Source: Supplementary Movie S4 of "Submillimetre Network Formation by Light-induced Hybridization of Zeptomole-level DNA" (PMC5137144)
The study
The authors focus an infrared laser into a droplet of DNA-coated gold nanoparticles and target DNA, and test how light-induced force and convection affect hybridization. It is cell-free. The 30-nm particles carry 12-base poly-T probes, attached by the 3′ end (probe I) or the 5′ end (probe II).

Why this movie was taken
It is one of a series comparing 24-base targets of different sequence (AAAA, AATT, TATA, TTTT) on the same probes. Here the target is half-mismatched AATT (12 A then 12 T), 100 pM. Single-panel bright-field transmission view, 100× oil objective, CCD at 15 frames/s; no fluorescent marker. The 1064 nm laser (43 mW after the objective, spot about 1 µm) was set 37.5 µm from the droplet edge and 24 µm above the coverslip, near the air-liquid interface. An earlier irradiation had been made at the opposite side of the droplet. Recording started with laser irradiation. No clock, scale bar or labels are visible in the two frames supplied; playback speed and total duration are uncertain.

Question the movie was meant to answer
What, if anything, happens to the nanoparticles around the laser spot over time with this half-mismatched target?

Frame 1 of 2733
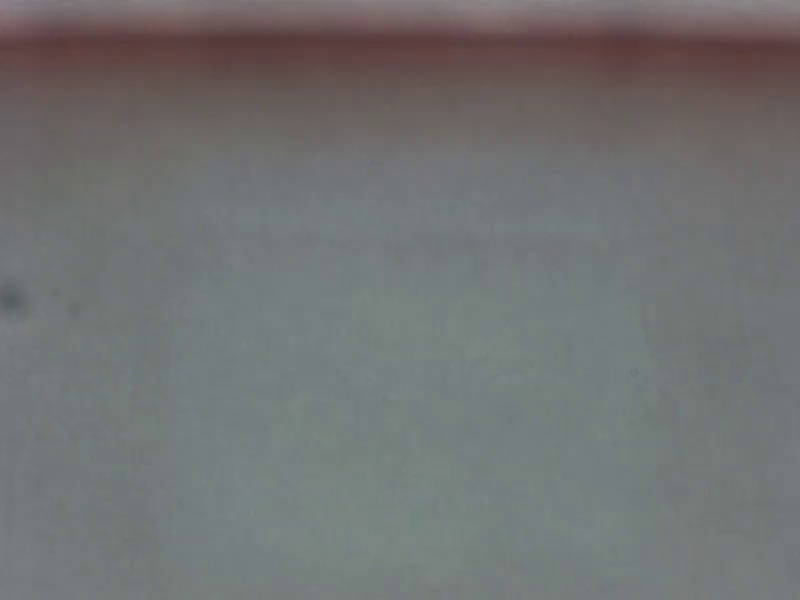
The system is a cell-free droplet in which 30-nm gold particles carry 12-base poly-T strands, attached by either the 3′ or the 5′ end. A fully matched 24-base poly-A target can pair with one particle through each half and bridge them into a network. The AATT target has only one A half, so it can dock on a particle, but its T half finds no partner among the T probes. Its A and T halves could also pair with each other or with another target, probably competing with docking.

The laser should supply two drives: optical force that pulls particles toward the focus, and local heating that stirs convection and delivers particles from farther away. In a related gold-DNA assay, convection was thought to carry 30-nm particles, on which the direct force was almost negligible [PMC11877512]. Heat can also melt short A–T duplexes. The experiment thus asks whether crowding alone gathers particles, or whether lasting assembly needs a bridging target.

At the start of irradiation, the particles appear dispersed in the interior, where no cluster stands out near the presumed focus. They are denser along the droplet edge, where a dark rim has the tint of dispersed gold. Single particles are too small to resolve, so small undetected clusters remain possible. One frame cannot reveal flow or hybridization.

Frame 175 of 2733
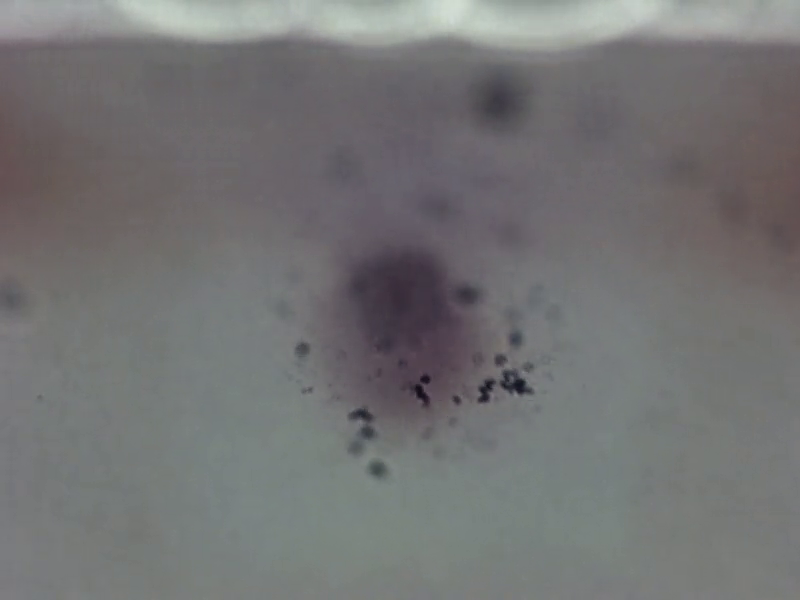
Gold particles are gathering around the presumed laser focus, even though this target should bridge them poorly. After a lag of about 4 s, a few dark bodies, probably particle clusters, appear and multiply. The change then accelerates into swirling dense material, and now a diffuse absorbing cloud sits among sharply defined grains. At the same time the rim facing the focus thickens, lifts off the droplet edge and sweeps inward as a band, crossing more than 20 µm in a few seconds and reaching the focus as the cloud forms; on both flanks it survives. The rim is thus a particle-rich reservoir that feeds the cloud.

The likely drive is laser heating, which stirs the convection that carries rim particles inward, while optical force and crowding concentrate them. The bright, scalloped boundary suggests the heated air-liquid interface also deformed. The diffuse cloud is probably concentrated particles or small out-of-focus clusters; the grains look like compact aggregates, though some early dark bodies could be microbubbles. Accumulation alone does not demonstrate hybridization: A-half docking, nonspecific sticking or heat damage to the DNA coat remain possible.

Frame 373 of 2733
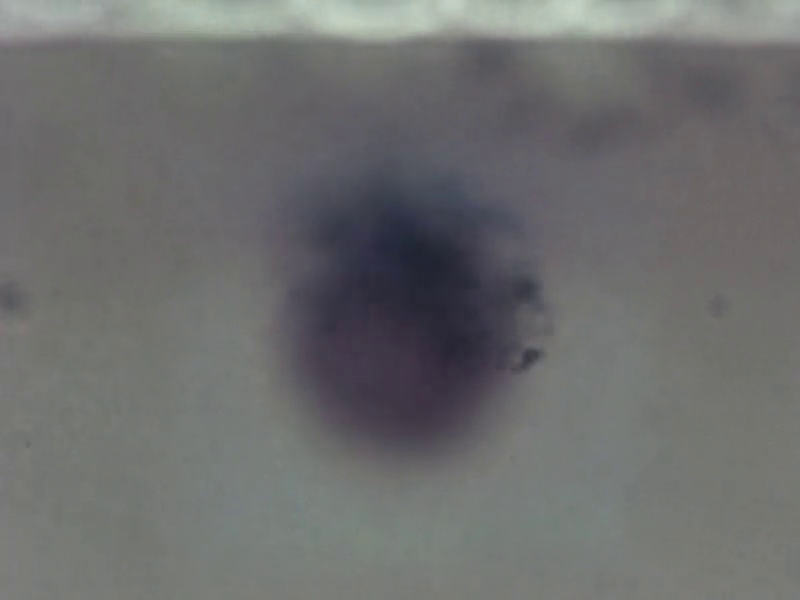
The cloud of gold particles first enlarges and then densifies. It spreads during the first part of the interval, then changes little in outline while absorbing more strongly. The remaining rim on both flanks fades at the same time, supporting its role as a particle reservoir that convection is draining toward the focus.

The cloud's tint also shifts away from that of dispersed gold toward longer-wavelength absorption, mainly on the side facing the droplet edge. In other gold colloids this reflects plasmon coupling between closely spaced particles, although greater optical thickness contributes too. Crowding or weak sticking could explain it: a docked AATT exposes a T half, and adding further AATT still leaves a T end, so ordinary A–T pairing should not link two T-coated particles.

The grains line up along the cloud's inner side, dwindle, and survive mainly on one flank, where a trail of clusters suggests circulating flow. They may be swept away, incorporated or hidden. The cloud ends lopsided and ragged, so it is probably still a mobile, flow-shaped accumulation.

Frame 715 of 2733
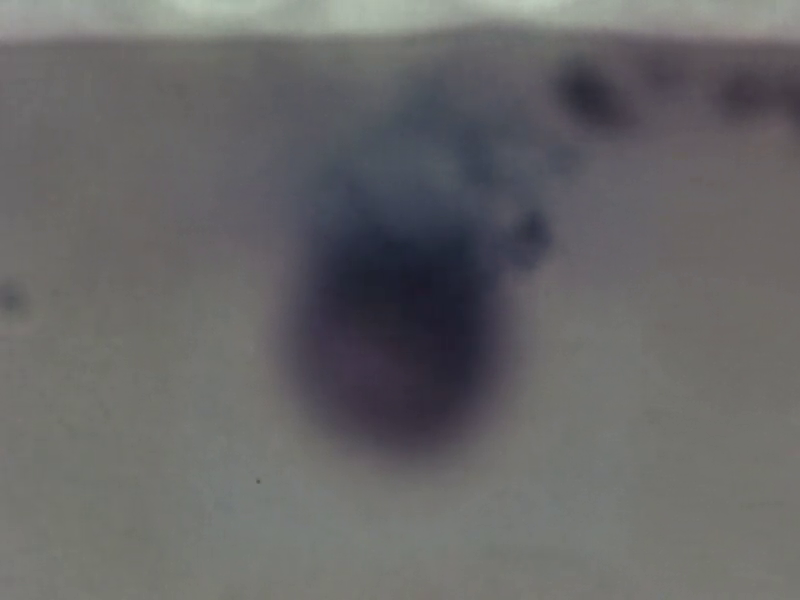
The gold particles now stream through the cloud and leave it toward the droplet edge. Its boundary facing the droplet interior stays about 26 µm from the presumed focus, apart from brief spurts; the clearest throws clumps beyond it for only a fraction of a second. The edge-facing side meanwhile opens into a hazy plume. Followed from moment to moment, blurred clumps travel from the cloud to the edge at very roughly 5–10 µm/s and then slide along it, becoming denser on one flank. The visible layer is therefore mainly an outflow, and supply probably arrives at another height, with losses near the focus roughly balancing it.

The grains did not simply dwindle, as I suggested: fine ones reappear along the flank and later within the cloud, while loops and streaks form and vanish beside it. The edge, which first gave up its particles, now receives clusters made near the focus.

Discrete clumps imply some cohesion, yet their changing shapes suggest loose or continually remodelled assemblies. Weak contacts or heat-damaged DNA coats could explain this without target bridging. The plume's longer-wavelength absorption fits closely spaced particles, but does not prove hybridization.

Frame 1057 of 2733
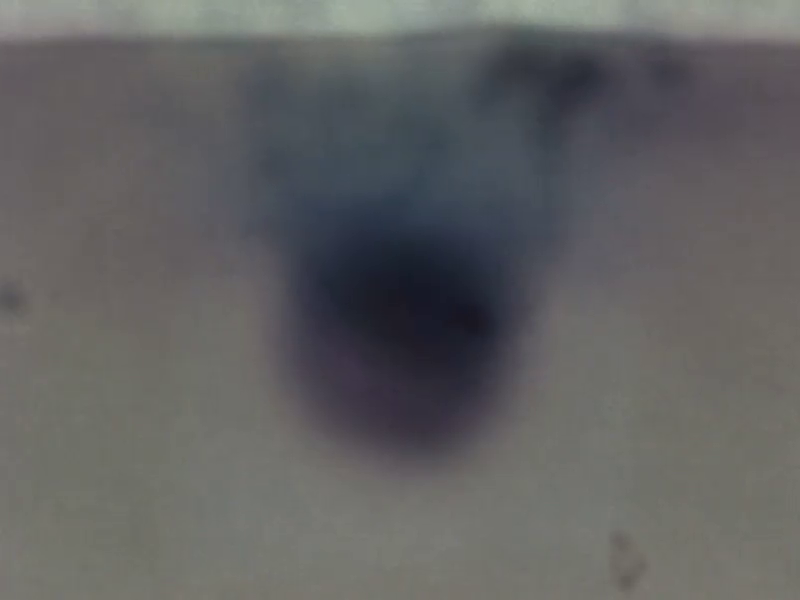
The gold particles hold a near-steady accumulation while the material between it and the droplet edge is reorganised. The cloud's inner margin stays put, but its edge-facing half absorbs more strongly and the patchy plume widens into a smoother veil reaching the edge, so loose particles or small clusters are probably still being supplied.

The scattered clumps on one flank give way to a dense patch at the droplet edge. A dark strand then links this patch to the cloud, with sharp grains at the cloud end, and fades soon after. Material along this flank keeps moving edgeward, so the strand looks like aggregates strung along the outgoing stream, with the patch perhaps in a slow-flow zone where they pile up, rather than a rigid filament.

The cloud's inner side keeps a tint closer to dispersed gold, while the plume absorbs at longer wavelengths. Particles may therefore become more closely coupled as they pass through the heated region and out toward the edge, although depth and thickness also matter. Little outward growth fits flow-limited crowding better than a steadily expanding DNA-bridged network, but does not exclude weak binding.

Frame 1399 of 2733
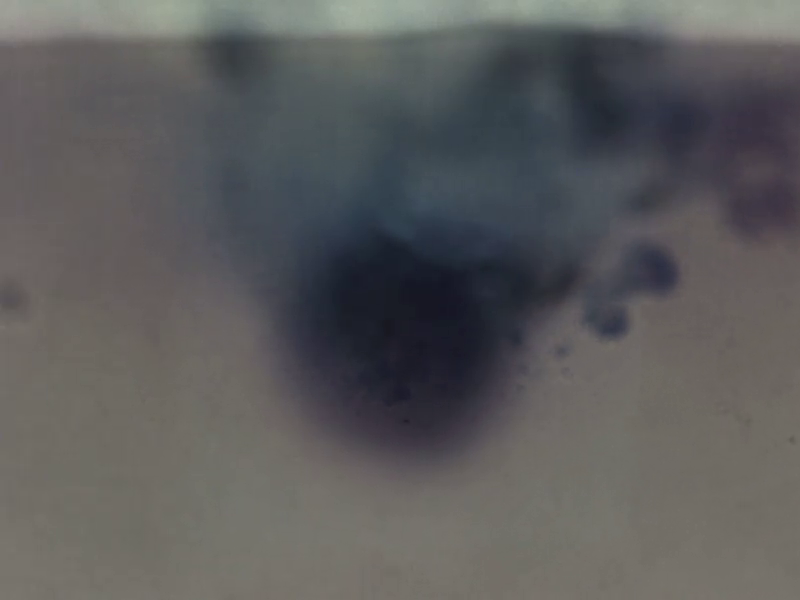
The gold particles now form cohesive aggregates at the cloud's margin, while its inner boundary toward the droplet interior stays almost fixed. After a quiet start, sharp grains appear around the inner half of the cloud. One flank then extends a ragged strand toward the edge patch, and the grains form an arc across the cloud. Finally the arc breaks up within about two seconds: branched pieces and clumps leave its flank end one after another and are carried along the flank toward the edge patch, while only a few fine grains stay on the cloud.

The arc probably marks where convection slows or turns, letting clusters meet and stick. Branching suggests sticking on contact; the departing clumps look rounded partly because they blur as they leave the focal plane, though compaction is possible. The inner cloud also loses some of its dispersed-gold tint as it darkens, consistent with closer packing or greater thickness, and a second patch forms at the edge on the opposite flank.

This weakens my crowding-only emphasis: some contacts hold while the pieces are swept along, but the arc is not yet anchored against the outflow. Nonspecific sticking or damaged DNA coats remain likelier than AATT bridging, but the images cannot identify the bonds.

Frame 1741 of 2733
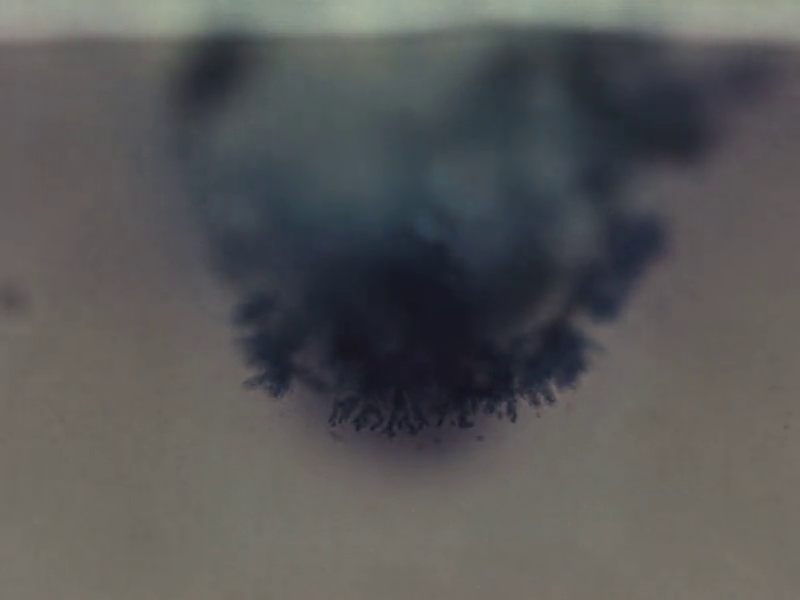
The gold particles are now building a persistent, growing aggregate along the cloud's inner margin. Granular clusters appear there early and join into an arc; pieces still tear off and drift to the edge along both flanks, but the arc stays and thickens into a nearly continuous belt. A flank clump, after changing shape at first, holds its position and fattens until it nearly joins the belt. Late in the interval the belt shifts a few micrometres back toward the focus and sideways within about two seconds, keeping its shape, so it moves as one connected body.

After that shift the belt bristles with short branches pointing toward the droplet interior, over remaining haze whose tint is closer to dispersed gold. This suggests transport-limited growth: particles or small clusters delivered from that side stick where they first touch, so protruding tips capture more than sheltered gaps. The visible haze narrows because the tips advance over it; its outer limit does not retreat, so there is no sign that it is being used up, and it may lie at another height.

My earlier picture of loose, brief contacts now looks too weak, because these bonds survive the flow. Partial sharing of one A half between two T probes could help, but nonspecific or heat-induced sticking remains equally compatible; branching does not identify the bond.

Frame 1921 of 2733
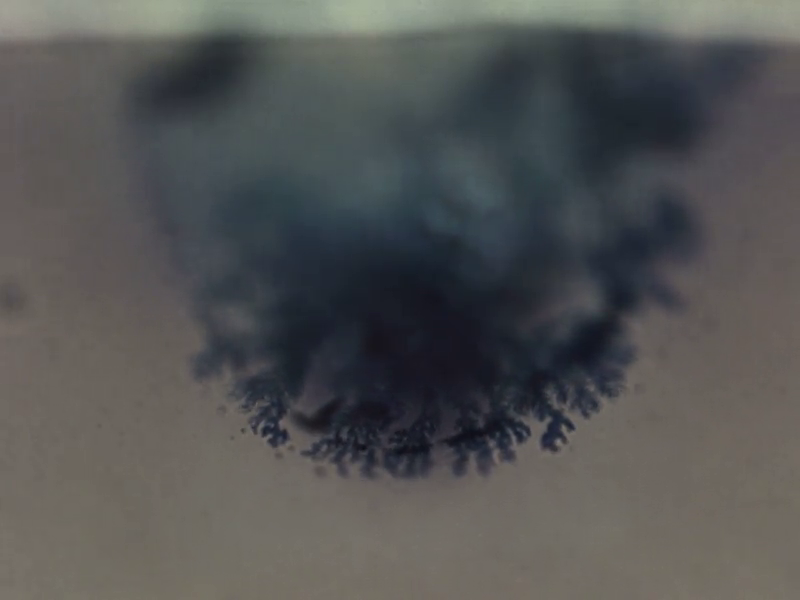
The gold-particle aggregate now grows as a connected, branching network and also shifts while it grows. Its fringe toward the droplet interior advances by roughly 7 µm, about 0.5 µm/s, and thickens into fan-like trees. One recognisable branch persists throughout, fattening while drifting outward, so its contacts hold and tip growth alone cannot explain the advance there. Both flanks spread too, and paler gaps open behind the belt, where dark, sharp-edged strips appear late. Probably flow, or expansion of the heated zone, pushes and stretches the belt, with denser sheets folding or tearing behind it; a hidden bubble is another possibility.

The haze nearly disappears from view because the tips reach and cross its outer limit, which had stayed fixed all along. The aggregate thus grows past the margin that convection seemed to set, fed from liquid with few visible particles or from another height. Its cohesion is clear, but stable branching still cannot separate weak AATT-assisted pairing from nonspecific or heat-induced sticking.

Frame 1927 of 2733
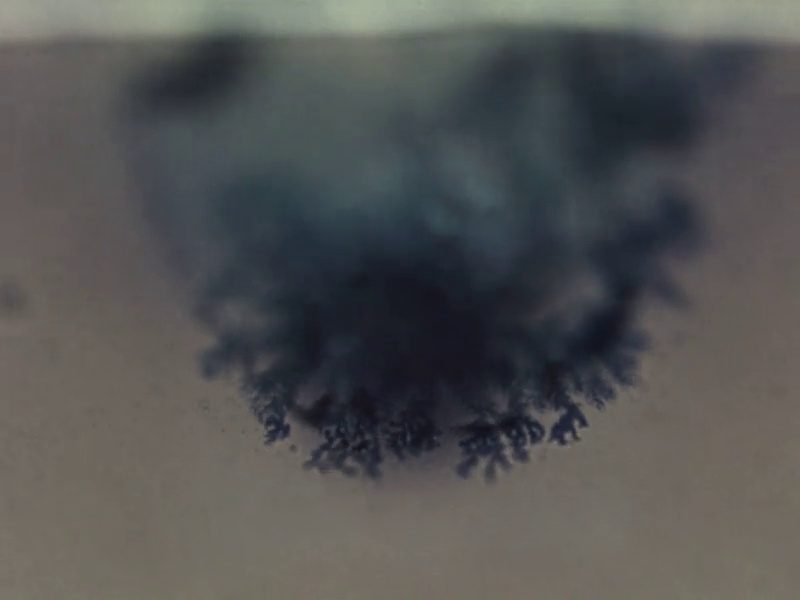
The gold-particle network breaks along its growing margin, and its pieces shift and tilt largely as units. Within only a few frames, the middle clump pulls back by about 2–3 µm or tips out of focus, and a gap opens between it and the neighbouring fan. That fan slides about 2 µm sideways, the one on the other side shifts less, both keep recognisable branches, and the blurred patches at the droplet edge stay put, so this is motion of the network itself. That is too quick for tip-by-tip growth. Flow or a shifting heated zone has probably strained the belt until weak links between clumps gave way.

The paler pocket behind the belt fills with dark material, and the dark strips there blur or fade, consistent with sheets turning or refolding. A collapsing hidden bubble is also possible.

Faint haze shows through the new gap, as expected if it lies beneath or behind the fringe rather than having been captured. Contacts within clumps hold better than those between them, but this still does not identify the bond.

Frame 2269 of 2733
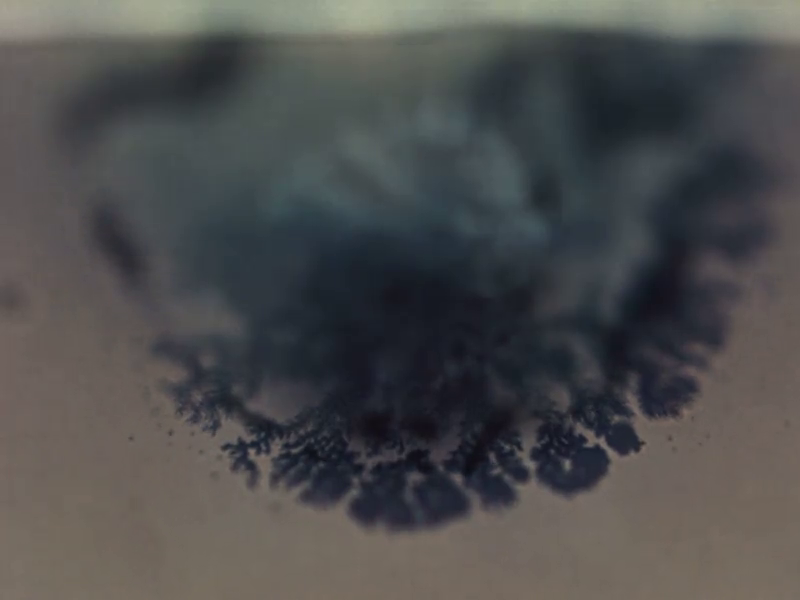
The gold-particle network keeps growing outward, but its tips now fill in as compact, rounded lobes instead of fine branches. New material closes the recent gap early on, so that break was only a temporary setback. The middle lobe then lurches outward by about 2 µm within a second, another shift of the network itself. After that the front advances only about a third as fast as before, while the lobes broaden and smooth; one encloses a small hole and keeps it, showing that particles are added to a lasting framework. Fine branches survive at the lobe bases, and narrow clefts still separate neighbours.

Sticking has probably become less efficient per contact, letting particles explore the surface before binding; denser supply or local rearrangement could also fill the gaps. New lobes start with a tint nearer dispersed gold, then darken toward longer-wavelength absorption, consistent with thickening or tighter packing. The front has passed the haze's outer limit, so the supply is too dilute to see or arrives from another height. The flanks spread too, and a separate dark strip appears late on one. Slower, reversible sticking would suit weak DNA pairing, but does not prove it.

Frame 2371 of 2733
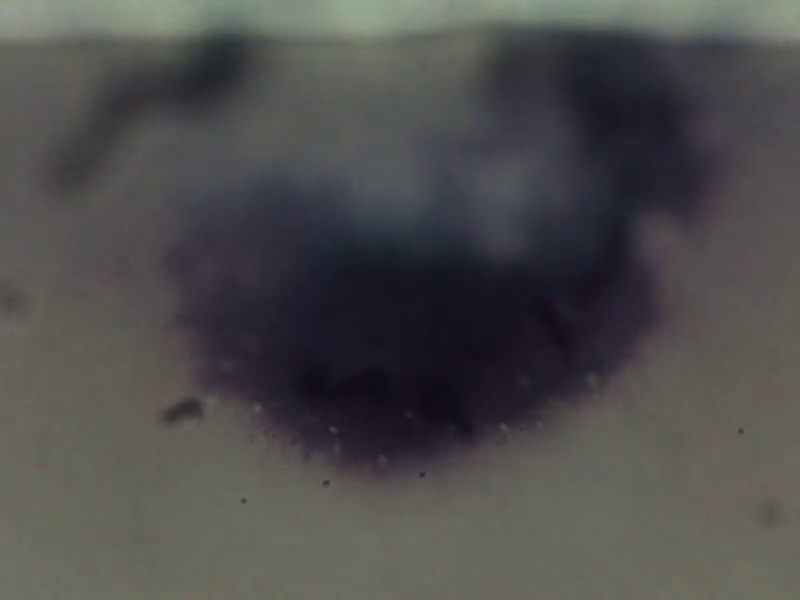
The gold-particle network loses its support all at once, slides toward the droplet edge and begins to loosen. It changes little at first; then, within a third of a second, the pale, creased structure near the focus vanishes, the front springs about 3–4 µm outward, and dark folded pieces and a worm-like fragment stand out as the sheet relaxes. The laser has almost certainly gone off: in companion movies with the AAAA and TATA targets, a similar sudden change comes at the same elapsed time, to within a few frames, although the frames carry no laser signal.

Over the next few seconds, the clefts and lacy gaps fill in, leaving pinholes, and the whole sheet moves edgeward by about 13 µm, folds and margin together, so the receding margin is transport rather than erosion. The margin then frays into haze while pinholes inside it stay sharp, so some real shedding adds to any defocus.

Long-wavelength absorption falls by about a quarter while shorter-wavelength absorption is unchanged: the gold is still there, but its particles are probably less tightly coupled. Close packing therefore depended partly on the laser drive. The matched target shows the same shift, so it is not a sign of weak AATT pairing. The dark folds and edge patches persist, so some material remains more tightly bound.

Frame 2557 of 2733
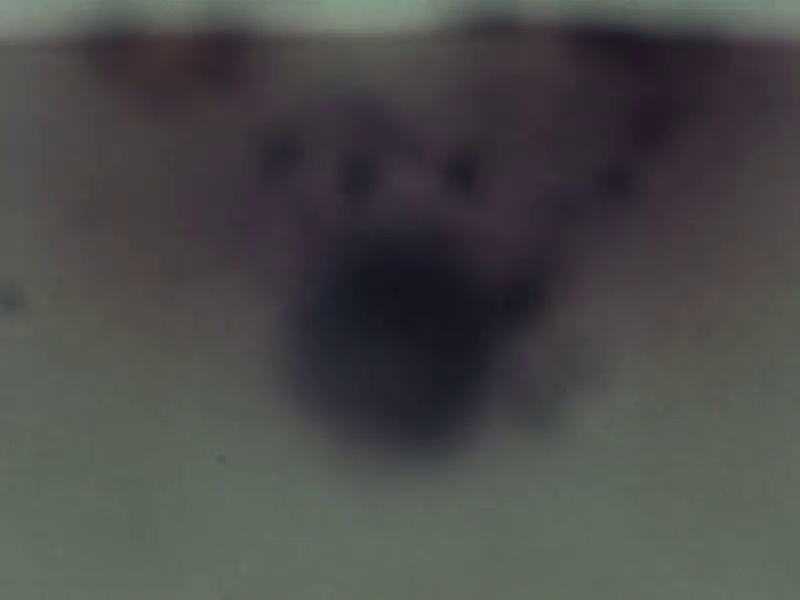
The gold-particle sheet slides off a compact core and dissolves into a spreading population of loosened particles. The folded pieces and the worm-like fragment drift steadily toward the droplet edge, the folds at roughly 3 µm/s, while the core stays near the old cloud's position. As the overlying sheet slides away, the core emerges as a rounded, blurred mass, and the trailing folds separate into discrete clumps beyond it. Sheet and core were therefore layers at different heights.

Haze fills the pale gap near the edge and spreads along both flanks, with a tint closer to dispersed gold, and one edge patch fades. The folds stay distinct while the sheet around them turns to haze, which favours real particle release from the sheet over defocus alone. Total shorter-wavelength absorption hardly changes as the longer-wavelength part keeps falling, so particles separate rather than leave. With the laser presumably off, evaporation may drive the edgeward flow, as in other drying colloidal droplets [PMC9163176], but residual convection is possible.

Contacts in the core and clumps outlast those in the sheet, suggesting a range of bond strengths: weak A–T pairing or crowding in the loose fraction, perhaps damaged coats or irreversible sticking in the rest.

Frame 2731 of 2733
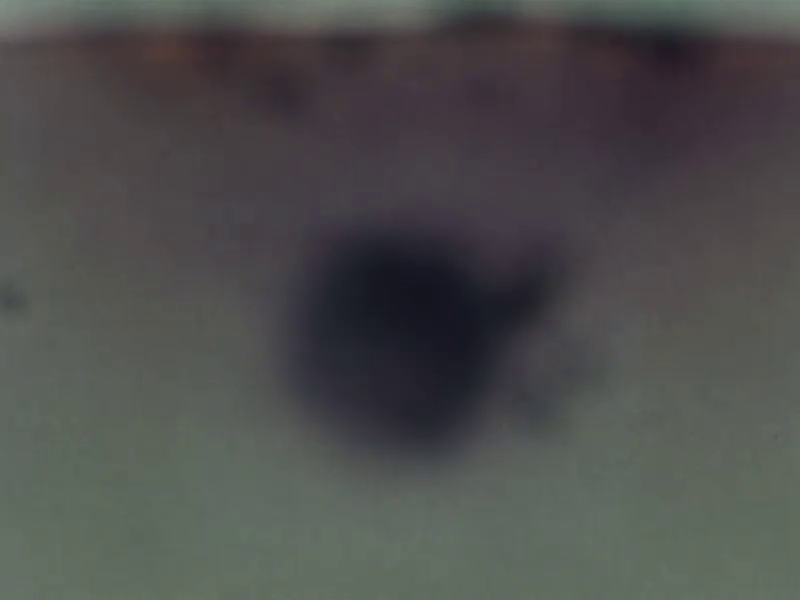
The gold particles sort into a core that stays put and a loose fraction that clears toward the droplet edge. The clumps beyond the core drift edgeward quickly at first, then slow and blur into the rim, with one stalling just short of it. Haze fills the pale gap there and thins near the core, so the rim reservoir is probably re-forming by evaporative or residual flow.

The core keeps its size and position, as do its side arm and a faint ragged cluster, which suggests that they lie below the moving layer or are attached to the glass. Since the core does not visibly shrink, the haze probably came mainly from the sheet, although blur could hide slow loss from the core.

With this half-mismatched target, particles therefore accumulate and build a network, which leaves the focus and largely loosens once the drive ends, above a compact remnant. That fits weak or nonspecific contacts plus some tightly stuck material, but detachment alone does not show weak pairing: the fully matched network also leaves the focus after its own abrupt change.

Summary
Gold particles carrying T strands meet a target that can dock fully on only one particle. The laser probably heats the liquid and drives convection, while optical force and crowding concentrate particles. At frame 1 they are dispersed apart from a particle-rich rim. By frame 175 the facing rim has swept inward and a cloud has formed near the presumed focus. Through frames 373–1057 it darkens, with absorption shifting to longer wavelengths as expected for close-packed gold; its inner margin barely moves and clumps stream from it to the droplet edge. Near 1399 an arc of clusters forms and is swept off; soon after, clusters hold. They make a branching belt by 1741, which advances, breaks briefly near 1927, regrows and fills into rounded lobes by 2269. Between 2301 and 2306 the network suddenly relaxes, almost certainly because the laser went off. It slides edgeward and loosens into haze, leaving a compact core at 2731. If every camera frame was kept at 15 frames/s, the movie spans about 182 s, with the break at about 153 s; playback speed is unverified.

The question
The movie answers this partly. It clearly shows that particles accumulate around the presumed laser spot despite the half-mismatched target: dispersed at frame 1, a dense cloud at 715, a branching aggregate at 1741 and a wider, lobed network at 2269. After the break, the network leaves the focus and largely disperses, while a core remains at 2731. The movie does not show whether AATT hybridization holds the particles. Weak A–T pairing, nonspecific sticking and heat-damaged DNA coats all fit. The companion movies give a ranking, one run each and with differing starts: at 15 frames/s, a dense cloud forms within about 5 s with matched AAAA, 10 s here and 70 s with TATA, and only ragged clusters gather after about 115 s with TTTT. A lasting belt starts near 58 s with AAAA, 95 s here and 116 s with TATA. Detachment is not diagnostic, because the AAAA network also leaves, though larger connected pieces of it survive near the edge.

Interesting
First, the final core (2731) closely matches the early cloud (715) in place and size, and the cloud's inner limit never retreats while the network grows over it. The early cloud may therefore have laid down a deposit, perhaps on the glass; this revises my view of a purely mobile cloud. The AAAA movie also ends with a rounded mass where its cloud had been. Confidence is moderate. Focus through the droplet at several times, or stop the laser near frame 715.

Second, branches (1741) give way to rounded lobes (2269) as the front slows about threefold, whereas the AAAA belt is compact and cleft early on. Sticking may shift from first-contact capture toward slower, reversible binding, or supply may change. The change in shape is clear; the cause is uncertain. Vary salt, temperature and particle concentration, and track arriving clusters.

Third, after the break, long-wavelength absorption halves while shorter-wavelength absorption falls little (2301–2731). Much of the close coupling thus depended on the laser drive. AAAA and TATA show it too, so it does not report the sequence. Confidence is moderate, because the camera's overall tint also changes. Record local spectra with a logged laser shutter, then compare no-target controls and melt the core by warming it.

